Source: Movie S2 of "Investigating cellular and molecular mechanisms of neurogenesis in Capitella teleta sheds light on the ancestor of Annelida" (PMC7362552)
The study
The authors ask how neural precursor cells form the brain and ventral nerve cord of the marine annelid Capitella teleta, using lineage tracing, thymidine-analogue labelling and gene expression.

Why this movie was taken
It is part of the lineage tracing used to map the trunk neuroectoderm. One blastomere, 2d11 (label at lower left), was injected with the lipophilic dye DiI at the 32–64 cell stage; its descendants inherit the dye. No genetic manipulation is described. Single panel, greyscale: DiI-labelled tissue is white, unlabelled tissue and background are dark. The caption describes a stage 4 larva (48 h post injection), imaged live every 1 h and played at 3 frames per second; whether the first frame is exactly 48 h is unclear. Methods give z-stacks of 1 µm steps over 40 µm, for 48–72 h at room temperature. No clock or scale bar is visible in the frames supplied, and the orientation is not stated.

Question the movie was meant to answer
Where are the 2d11 descendants in the trunk, and do their position, shape and boundaries change over time?

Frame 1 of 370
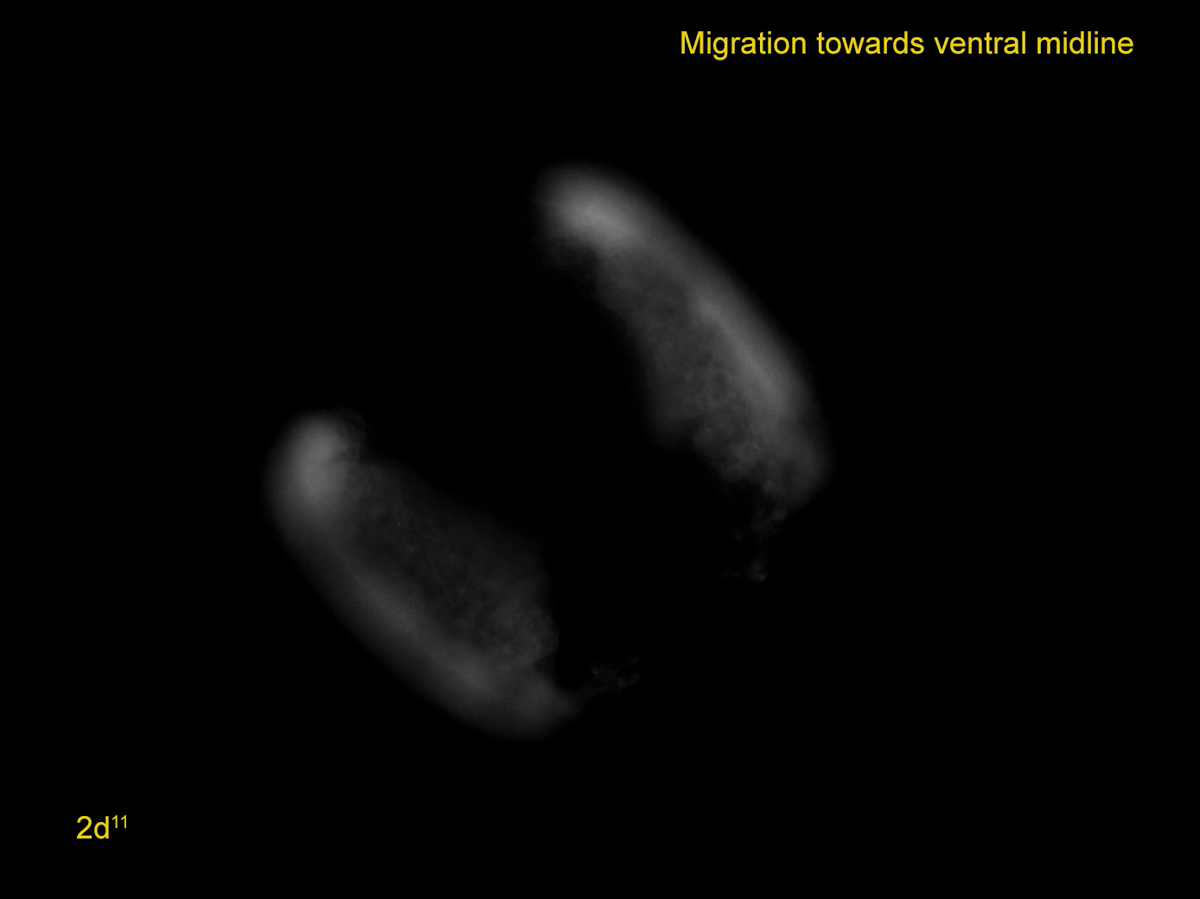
The 2d11 clone, a large part of the trunk ectoderm, lies in two separate sheets, one on each flank of the larva. In *Capitella*, spiral cleavage gives blastomeres predictable fates. Earlier fate mapping shows that 2d descendants spread around the trunk from the dorsal side, giving rise to epidermis and, ventrolaterally, to neuroectoderm. There, neural precursors leave the surface and build the ventral nerve cord. DiI sits in the membranes of the injected cell and passes to its daughters, so it reports ancestry, not neural identity; mesoderm, gut and other ectodermal lineages should be present but dark.

The wide unlabelled territory between the sheets is probably the ventral face, with the midline running along it, which would mean the left and right halves of the clone have not yet met. Each sheet is brightest along its outer margin, where the body wall curves away and more labelled tissue overlaps along the line of sight, and thins toward its inner edge. Fine labelled cells or fragments trail inward from both sheets at the same end of the larva, where the gap is perhaps closing first.

The movie tests whether these inner edges advance on the midline, as its title proposes; one frame cannot show movement.

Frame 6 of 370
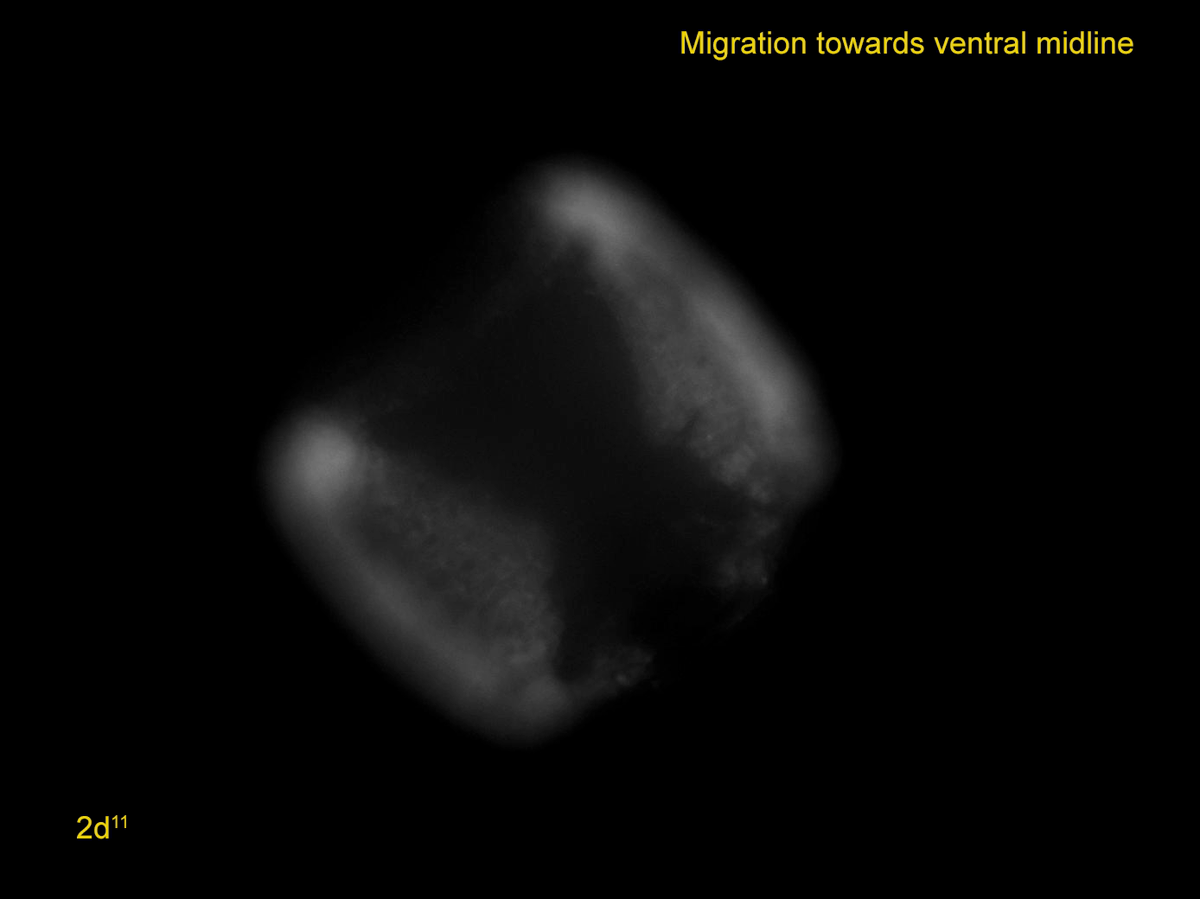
The two halves of the clone are probably one continuous sheet wrapped over the back of the larva, so my earlier "two separate sheets" is likely true only of the side facing us. A faint, diffuse DiI glow now fills the space between the flanks and spans their bright ends, as labelled ectoderm on the far side would look when out of focus. This fits the known dorsal-to-ventral spread of 2d descendants. The glow's appearance need not mean growth; a change in focus, tilt or exposure could reveal it.

The main inner edges have barely moved, so there is no clear advance toward the midline yet. At the opposite end, the small groups of labelled cells reaching inward from each flank look fuller and slightly more extended. These cells may be leading the clone across the ventral face there, but the same optical change could simply have brought more of them into view.

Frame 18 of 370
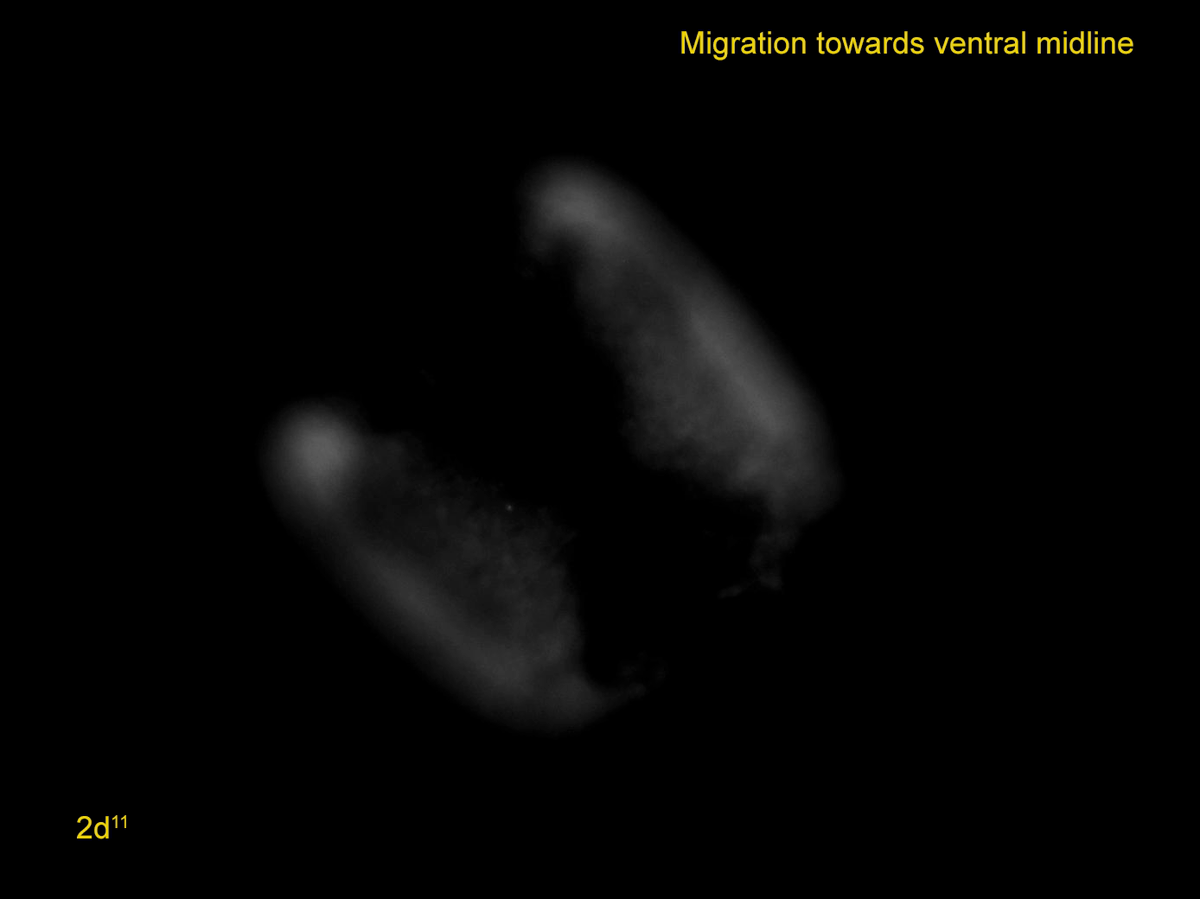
Both halves of the 2d11 clone are now spreading toward the ventral midline, the first clear advance in this movie. Where the sheets are broadest, the unlabelled gap is a fifth to a quarter narrower than in the first frame, and up to a tenth or so of it closes within this interval. The outer body wall draws in by only about 5%, and a simple roll of the larva would carry both edges the same way, so real convergence is the likelier reading, though focus may contribute.

The labelled flanks also lengthen, by roughly 7–10% since the start. Narrowing with lengthening is what cell intercalation would produce, but flattening, division or a change of posture could give the same geometry. The edges advance as coherent fronts, so the ectoderm is probably moving as a sheet; single cells cannot be followed well enough to choose.

The small groups that I suggested might be leading the clone look thinner, but faint signal has dropped out everywhere. They reach at least as far inward as in the first frame, so they have not retreated. The far-side glow has also faded, most likely optically, leaving the dorsal connection unconfirmed.

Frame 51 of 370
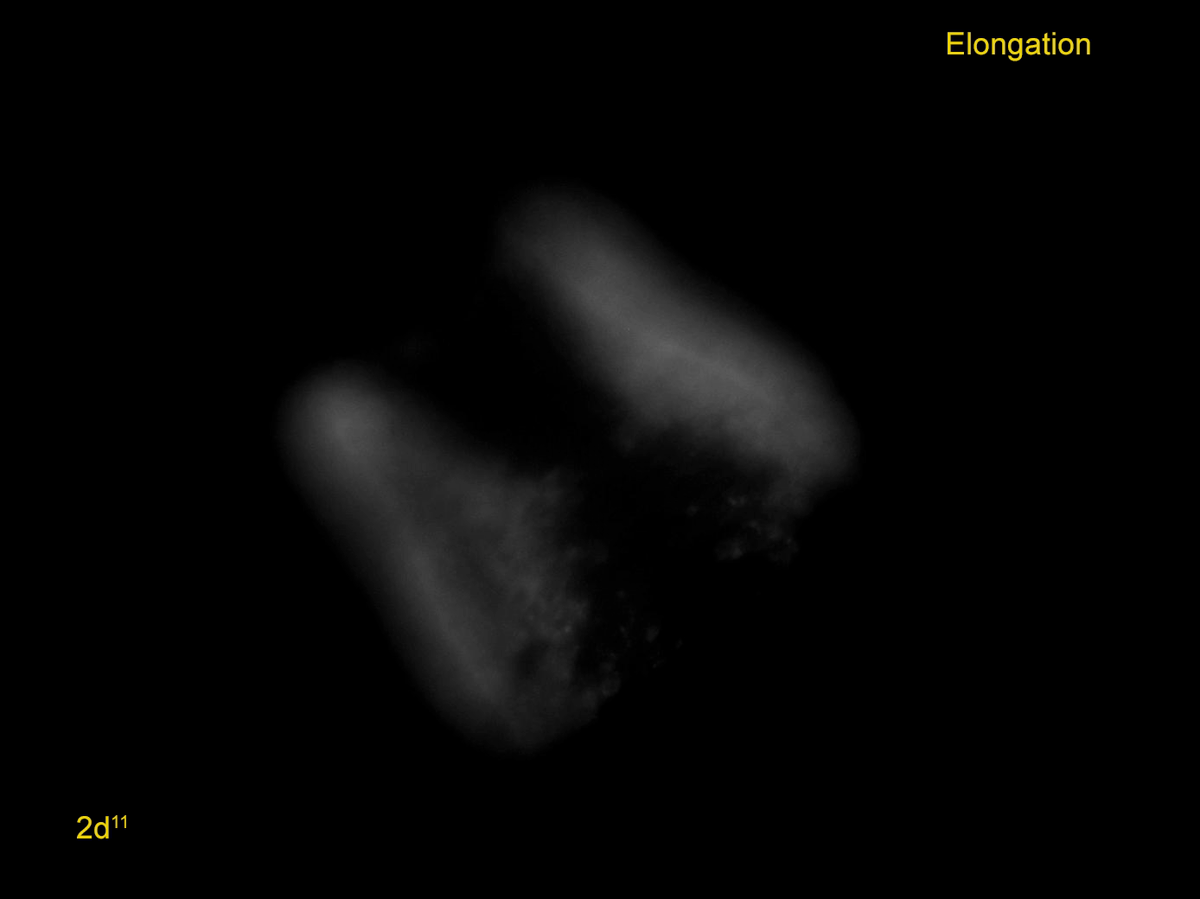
The 2d11 clone makes its largest advance toward the ventral midline. At mid-trunk the unlabelled gap shrinks by about two fifths while the outer body wall there narrows by less than a tenth, so the inner edges move farther than the wall could carry them. The trunk is also remodelled: at the end without the loose cells its outline narrows by about 13%, while at the other end it widens by a similar amount, the gap there hardly closes and one flank becomes indented. A rigid turn in the image plane cannot explain this, though tilt may contribute. The change builds over five successive images, about five hours at the stated hourly steps, so a brief muscle twitch is unlikely.

The movie now calls this phase "Elongation", and the labelled flanks do lengthen at first, to about 13–16% longer than in the first frame. They then shorten to near their starting length while the gap keeps closing. The early combination of narrowing and lengthening fits convergent extension, but no cell exchange can be seen, and the later shortening suggests that bending or contraction of the body wall also takes part.

At the spreading end, the clone's edge has become ragged, with separate labelled cells or fragments beyond it. They may be loosening or mixing with unlabelled cells, but changing focus could also reveal them.

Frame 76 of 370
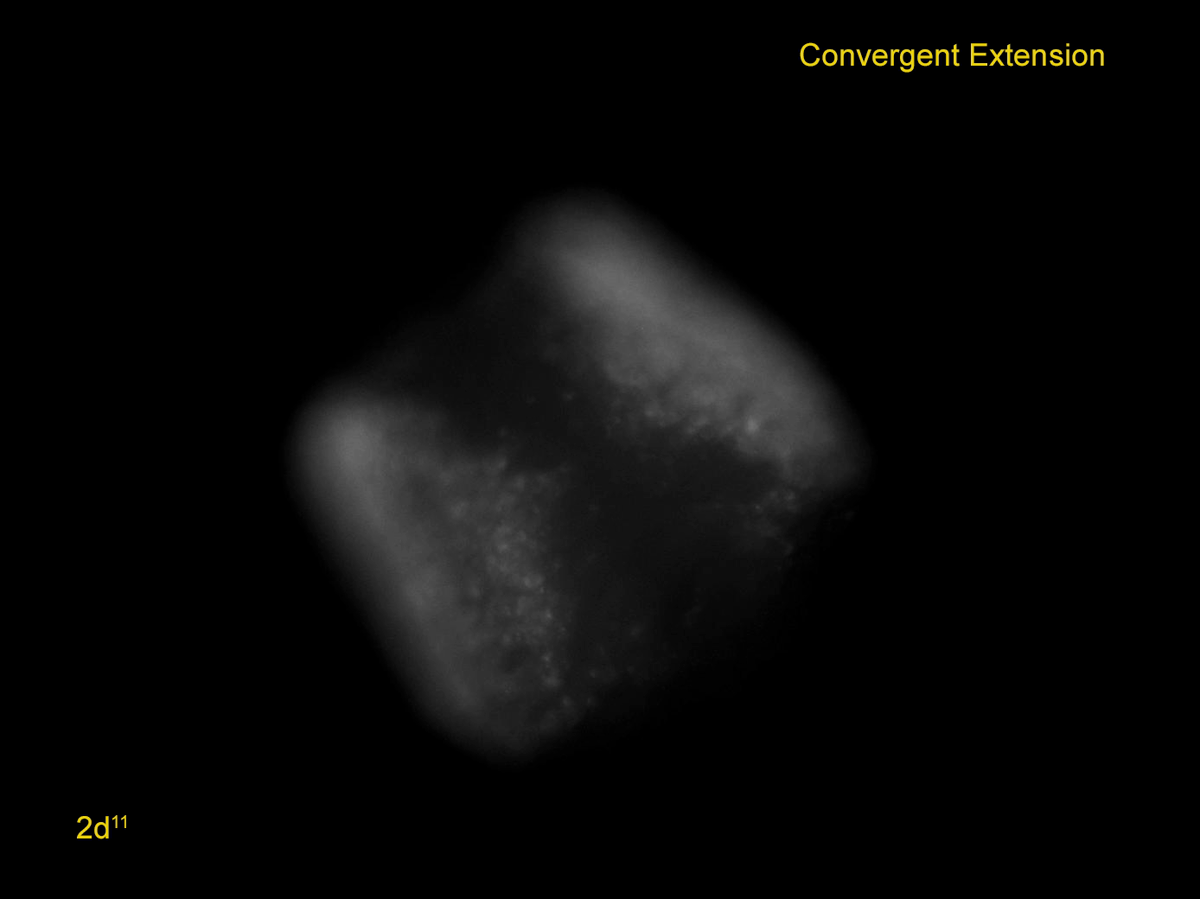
The trunk keeps most of its new shape. The indented flank rounds out, but the end that had narrowed widens again by only about 4–7%, leaving it clearly narrower than at the start of the movie. Because the change lasts over many images, lasting remodelling remains a good reading, although a held bend, sustained body-wall contraction or tilt is still possible.

The movie now names this phase "Convergent Extension", in which cells intercalate so that a tissue narrows and lengthens. Neither is clear in this interval: the labelled flanks do not lengthen and one shortens slightly, the gap across the midline stays near the narrow width it had already reached, and some loose cells now lie nearer their flanks. The closing and lengthening seen earlier have paused, or continue too slowly to resolve.

The inner margins of the clone become distinctly granular, probably because near-surface ectoderm has come into focus. The grains could be small cells or DiI taken into vesicles. A faint glow again spans the flanks and outlines the body, consistent with the clone continuing across the far side, but higher exposure or autofluorescence could also explain it.

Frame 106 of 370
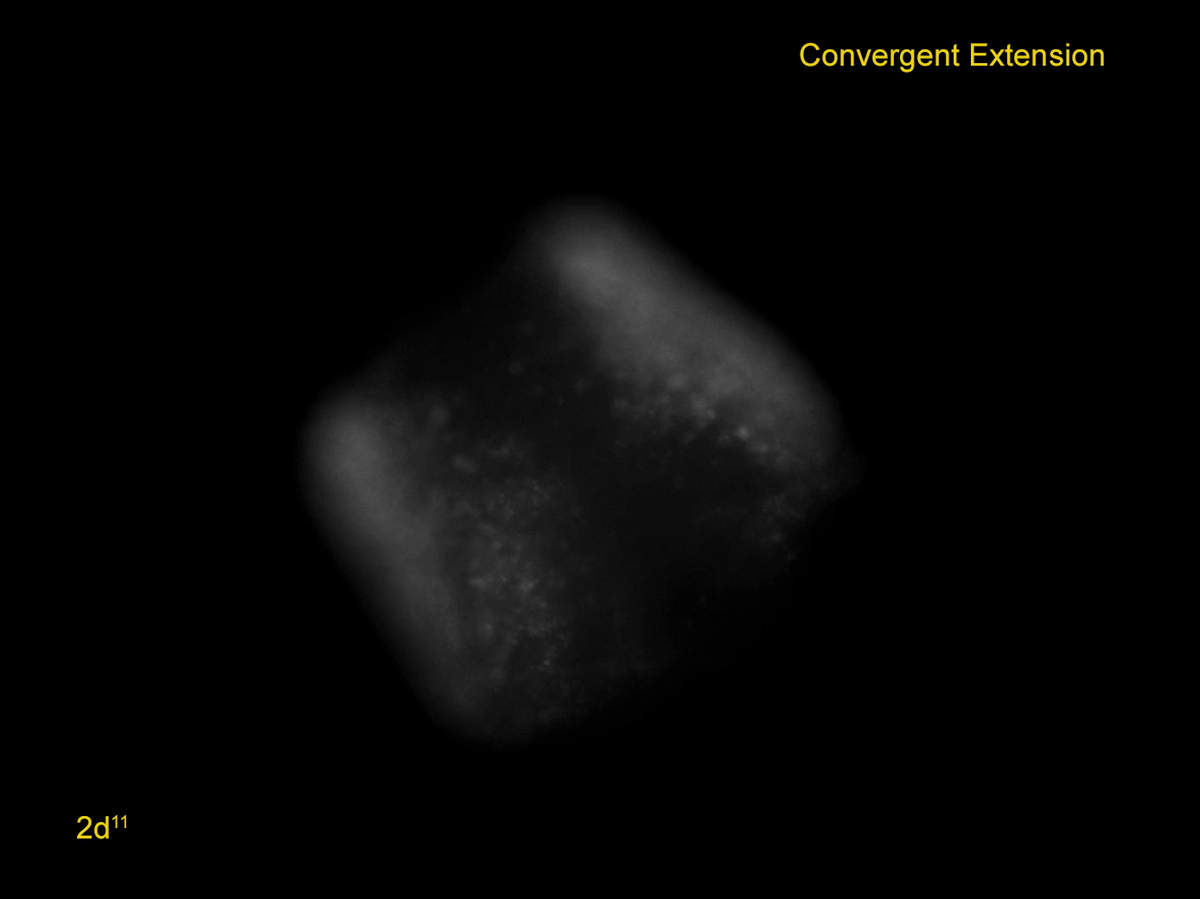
The 2d11 clone holds its position across the trunk over this interval. Its inner margins stay about as far apart as before, while the labelled flanks shorten by several percent, so the combined narrowing and lengthening that define convergent extension are not visible here. The body outline looks slightly smaller, but the labelled tissue also dims, which would shrink its apparent edge.

Between the loose cells of the two flanks, a dark round spot lies on the midline, clearest when the body glow is moderate. It is probably the mouth, which would make this the ventral face and the end with the loose cells anterior; earlier fate mapping found that 2d does not contribute to the foregut (PMC2949861), which fits its lack of label.

The texture of the medial clone also changes. On one flank, the broad labelled area beside the midline gap resolves into scattered grains, separated by a darker strip from the continuous outer band; the opposite margin also becomes more granular. Labelled cells may be mixing with unlabelled neighbours, or some may be moving inward, as neural precursors do in this region. A shallower focus or DiI gathering into vesicles would look similar. The few grains in the gap at the end that earlier narrowed were already faintly present, so they are not good evidence of new migration.

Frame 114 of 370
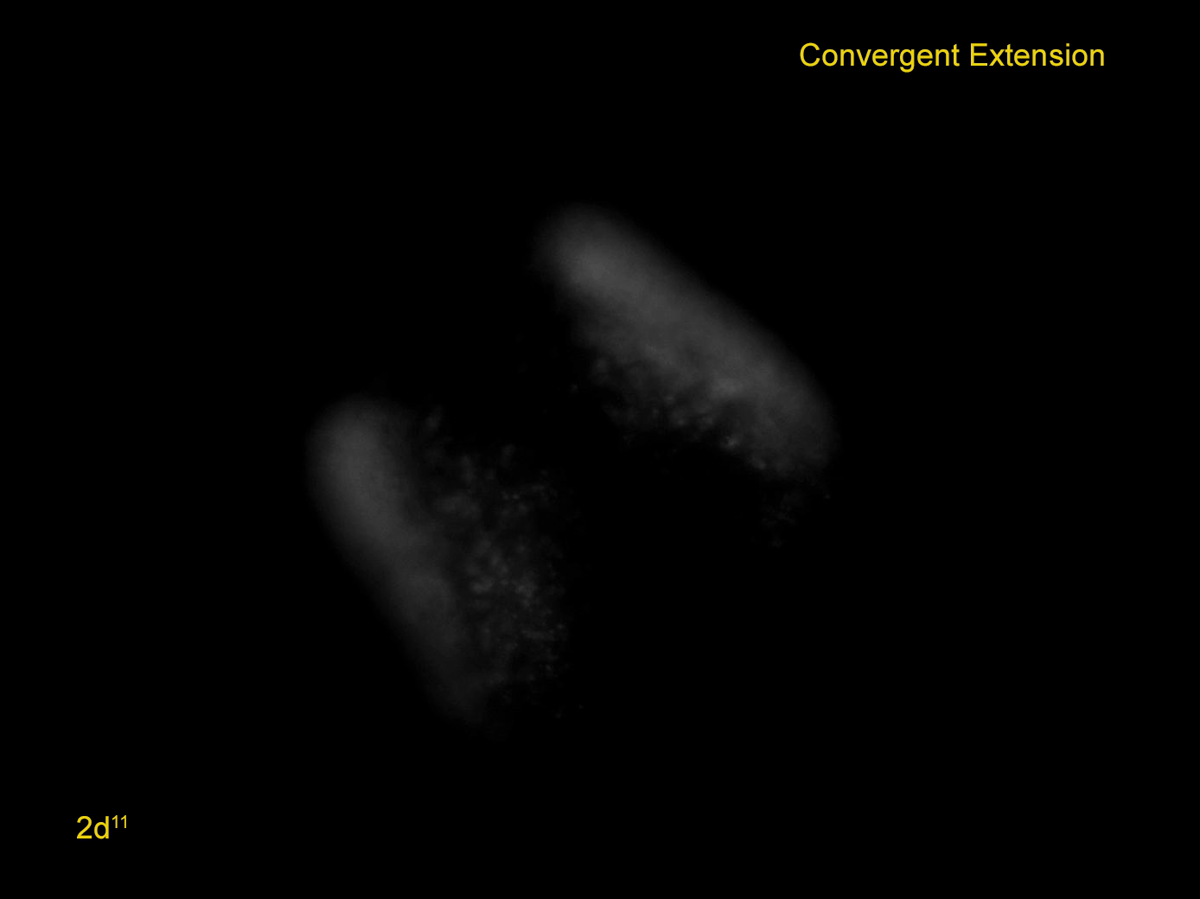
The 2d11 clone stays in place on both flanks of the trunk, with no measurable convergence or lengthening: its inner margins lie about where they did, and the labelled bands are no longer than before. Any shift along the margins is too small to separate from a slight change in tilt or focus.

The grainy medial part of the clone persists as a distinct domain even though the whole signal dims. On one flank it still lies beside the midline gap, set off from the outer band by the darker strip, and on the other the margin breaks into similar small patches. Persistence makes a stable tissue arrangement likelier, perhaps small ectodermal cells beside the more lateral epidermis, but DiI-filled vesicles remain possible.

The glow across the gap and the faint grains there have almost vanished along with the overall signal, so that glow remains weak evidence for a dorsal connection, and the loss of those grains need not mean that cells left or died.

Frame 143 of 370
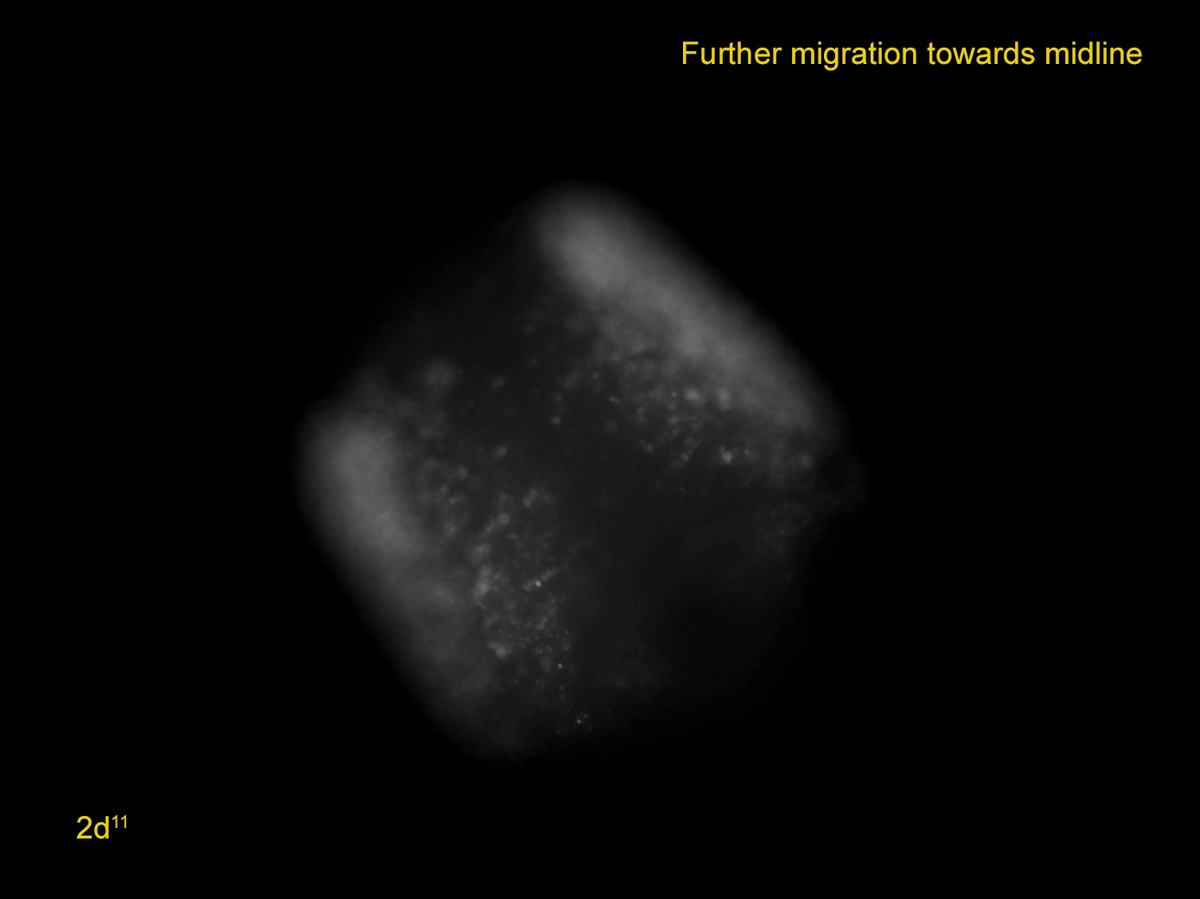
The 2d11 clone now has scattered labelled cells or fragments ahead of both flanks, but only at the end of the trunk that had narrowed earlier. They come into view gradually, before the sharp late rise in signal, so that brightening alone does not explain them. Because similar faint grains were there before the signal dimmed, some are probably the same ones returning to view, which argues that they had not left or died. A few near the less grainy flank do lie slightly farther inward, so local migration is possible.

The movie calls this "Further migration towards midline", yet along most of the gap the inner margins hold their place and the centre stays free of grains. Both medial domains are now granular, making the halves more alike. Some grains are broad or ring-like, as DiI-labelled cell membranes would look, while others are point-like and could be vesicles; the domain probably holds both. Slow ingression of neural precursors could contribute, but depth is not resolved here.

